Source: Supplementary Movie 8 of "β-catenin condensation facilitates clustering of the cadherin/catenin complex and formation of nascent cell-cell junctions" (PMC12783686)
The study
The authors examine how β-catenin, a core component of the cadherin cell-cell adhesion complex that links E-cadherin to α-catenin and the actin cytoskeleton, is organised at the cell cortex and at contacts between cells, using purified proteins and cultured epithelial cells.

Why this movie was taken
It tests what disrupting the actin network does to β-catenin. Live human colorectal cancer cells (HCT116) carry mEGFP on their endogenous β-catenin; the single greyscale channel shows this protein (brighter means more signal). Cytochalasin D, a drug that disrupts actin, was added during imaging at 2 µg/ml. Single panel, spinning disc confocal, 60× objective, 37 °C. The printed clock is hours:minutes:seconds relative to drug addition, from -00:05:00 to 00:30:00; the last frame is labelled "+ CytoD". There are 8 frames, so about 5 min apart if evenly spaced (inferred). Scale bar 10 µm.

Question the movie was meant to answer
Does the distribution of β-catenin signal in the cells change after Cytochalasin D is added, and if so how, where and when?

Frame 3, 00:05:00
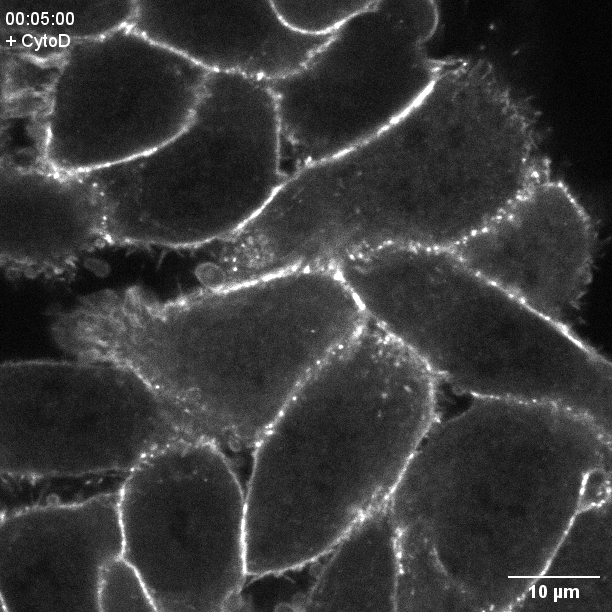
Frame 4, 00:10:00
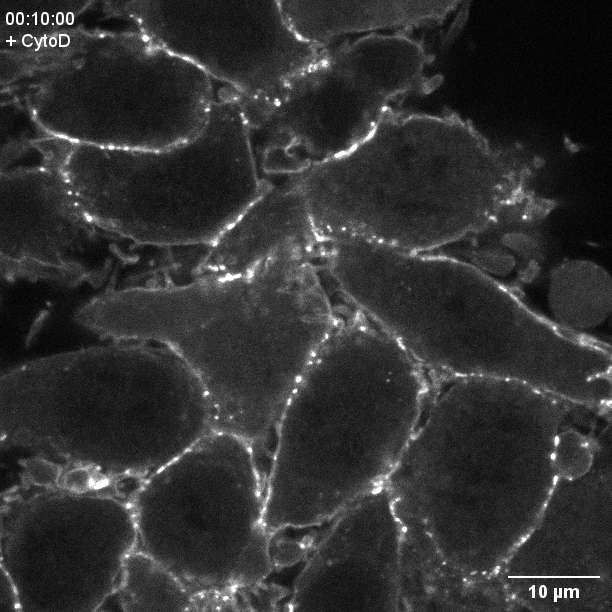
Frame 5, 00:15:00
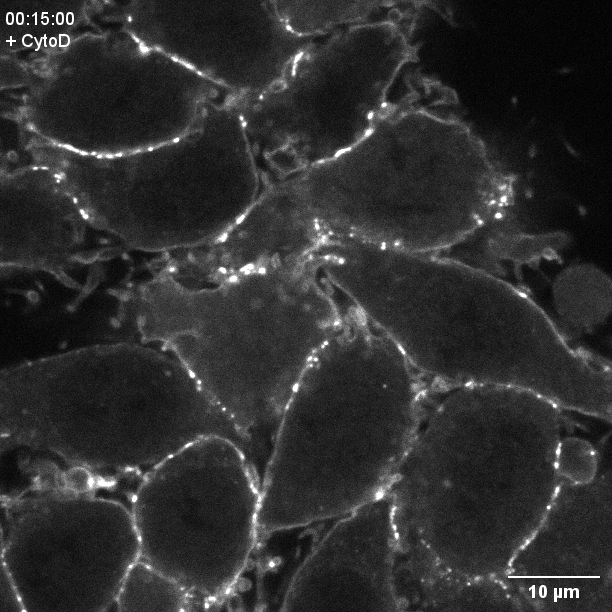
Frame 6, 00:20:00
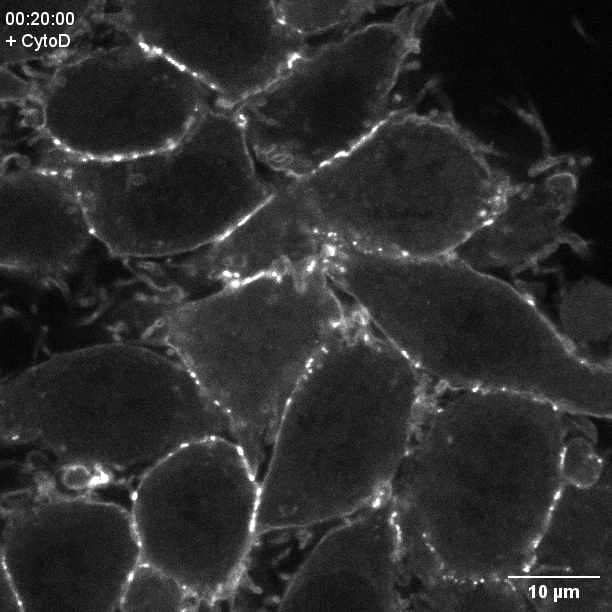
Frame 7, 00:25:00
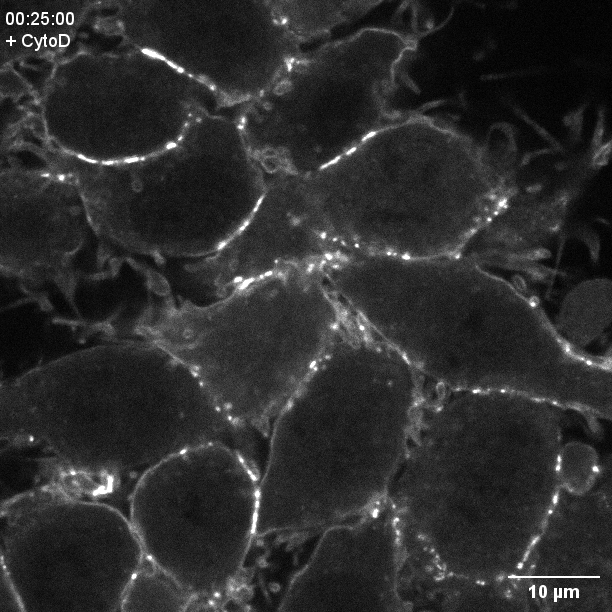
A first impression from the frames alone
When membranes part, bright β-catenin foci stay on one cell's edge while the facing membrane is thin and almost bare. Frames: a gap opens at this vertex at 5 min and persists, changing shape, to 30 min. From 10 min the rounded cell's shoulder facing the gap carries bright beads or a bar, while the lower neighbour's facing edge is a smooth dim line. Knowledge: trans-bound cadherin clusters should be matched across a contact, so clean separation predicts similar signal on both sides. Inference: clusters may be retained asymmetrically, pulled across with the partner's membrane (trans-endocytosis-like), held by residual actin on one side, or sustained by cis interactions or β-catenin assemblies without a partner. A thin flap of the central cell could still be the hidden partner; a dim tongue is seen there at 20 min.

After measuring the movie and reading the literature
Bright beads beside the gap touch another cell
At the one gap in question, the bright β-catenin bar that seems left on one cell after an actin drug lies where a thin flap, probably of a third cell, still abuts that edge, and a nearby contact that did split shows two equally dim edges; one short-lived bead at a second gap remains unexplained.

Two limits come first. Whether a partner membrane touches the bright bar cannot be tested here, since there is one plane, one colour and no membrane dye. And one bead at a different gap speaks against a general rule: left of the rounded cell, at 20 min, a bright bead (254) faces dark space (26), and by 25 min only 113 remains there. My claim therefore covers one gap, not all foci.

The first reader saw a gap open where three HCT116 cells meet after Cytochalasin D, with beads on the rounded cell's shoulder and a thin line opposite. The difference is there: the shoulder peaks at 176-213 from 10 to 30 min, the neighbour's edge at 88-138. But three cells border the gap. Earlier the shoulder adjoined the central cell, while the rounded-neighbour junction lay below the vertex and stayed bright. When the gap first shows, at 5 min, the two edges are equal, 130 and 138.

At 20 min a dim tongue continuous with the central cell abuts the bar and ends where it ends; at 15, 25 and 30 min a loop or flap lies on the same stretch. From 20 to 30 min signal just outside the bar is 62-86, against 27-36 outside the neighbour's edge. Synthetic bars of matching brightness gave 28-46, so blur is an unlikely cause. None of 347 bright samples along the shoulder faced dark lumen, and the 68 samples that did were dim, median 68-107. The link is weaker at 10-15 min (correlation 0.46-0.56), and tissue alongside does not always mean a bright edge.

The same cell supplies a control. Its left junction, one bright ridge at 20 min, is two thin lines of about equal brightness at 30 min (roughly 103 and 108 over 8 rows). So a contact that truly parts can leave both edges dim and matched.

The best reading, about 80%, is a surviving contact with a retreating flap of the central cell. Seen: the flap-like signal and the dim lumen-facing edges. Inferred: whose flap it is and that it adheres.

This agrees with the source paper, where contact clusters hold β-catenin from both cells and lie where membranes come close (Fig. 5, S5A-B), clusters coalesce with the drug (S5C), and free-membrane clusters also exist (Fig. 2A). VE-cadherin trans-endocytosis is known but needs actomyosin force. A field-wide test of foci facing dark space was withdrawn because dark cytoplasm mimics lumen. None of the three other movies opened can test the event. One-sided retention at the named gap is best treated as not real; the left-gap bead is the only remaining lead, at about 10%.

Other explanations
1. One-sided retention or partner membrane pulled across (about 10%). For: a membrane loop is attached to the bar; the left-gap bead looks one-sided at 20 min. Against: the shoulder's earlier partner was the central cell, whose tongue is still there at 20 min; the split left junction shows equal edges. VE-cadherin trans-endocytosis is reduced by blebbistatin. 
2. Partner-free clusters on a free edge (about 7%). For: the paper shows them (Fig. 2A; Fig. 5E); the left-gap bead could be one. Against: 0 of 347 bright shoulder samples face lumen. 
3. Focus or tilt (about 3%). For: abrupt change between frames 3 and 4. Against: the dim edge is thin and sharp, and the rounded cell's own lumen-facing edge is as dim in the same frames.

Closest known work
Nearest opened: PMC12783686 (source; passages and figures). Same: focal, two-sided β-catenin clusters at HCT116 contacts, coalescing with Cytochalasin D. Left over: only that this gap's bar sits beside a flap and that a split contact has equal dim edges, which is what that model predicts. 
PMC3946293 (opened, passages): VE-cadherin trans-endocytosis carrying β-catenin in endothelial cells, dependent on trans binding and actomyosin force. Differs: tagged donor cells, internalised structures, no actin-drug gap. 
PMC4728362 (abstract only, not opened): adhesive and non-adhesive E-cadherin populations in junctions. 
Six searches found no report of this exact event.

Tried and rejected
Field-wide dark-side test: few bright foci have a dark side <30 (drug frames 3-8: 6 of 751; frames 1-2: 6 of 311) against more dim maxima (241 of 1356 in frames 3-8). I withdraw it as evidence: crops show some 'dark sides' are just dark cytoplasm, bright blur biases it, and at <40 the bright fraction rises from 13/191 at 5 min to 19/94 at 30 min, against my reading. 
An earlier threshold of 28 had no positive control. 
Blur as the cause of the outside signal: tested with synthetic bars, not sufficient. 
Hand-placed lines matter: neighbour outside at frame 7 was 57 in a check (line reaching the vertex) and 28 in a check.

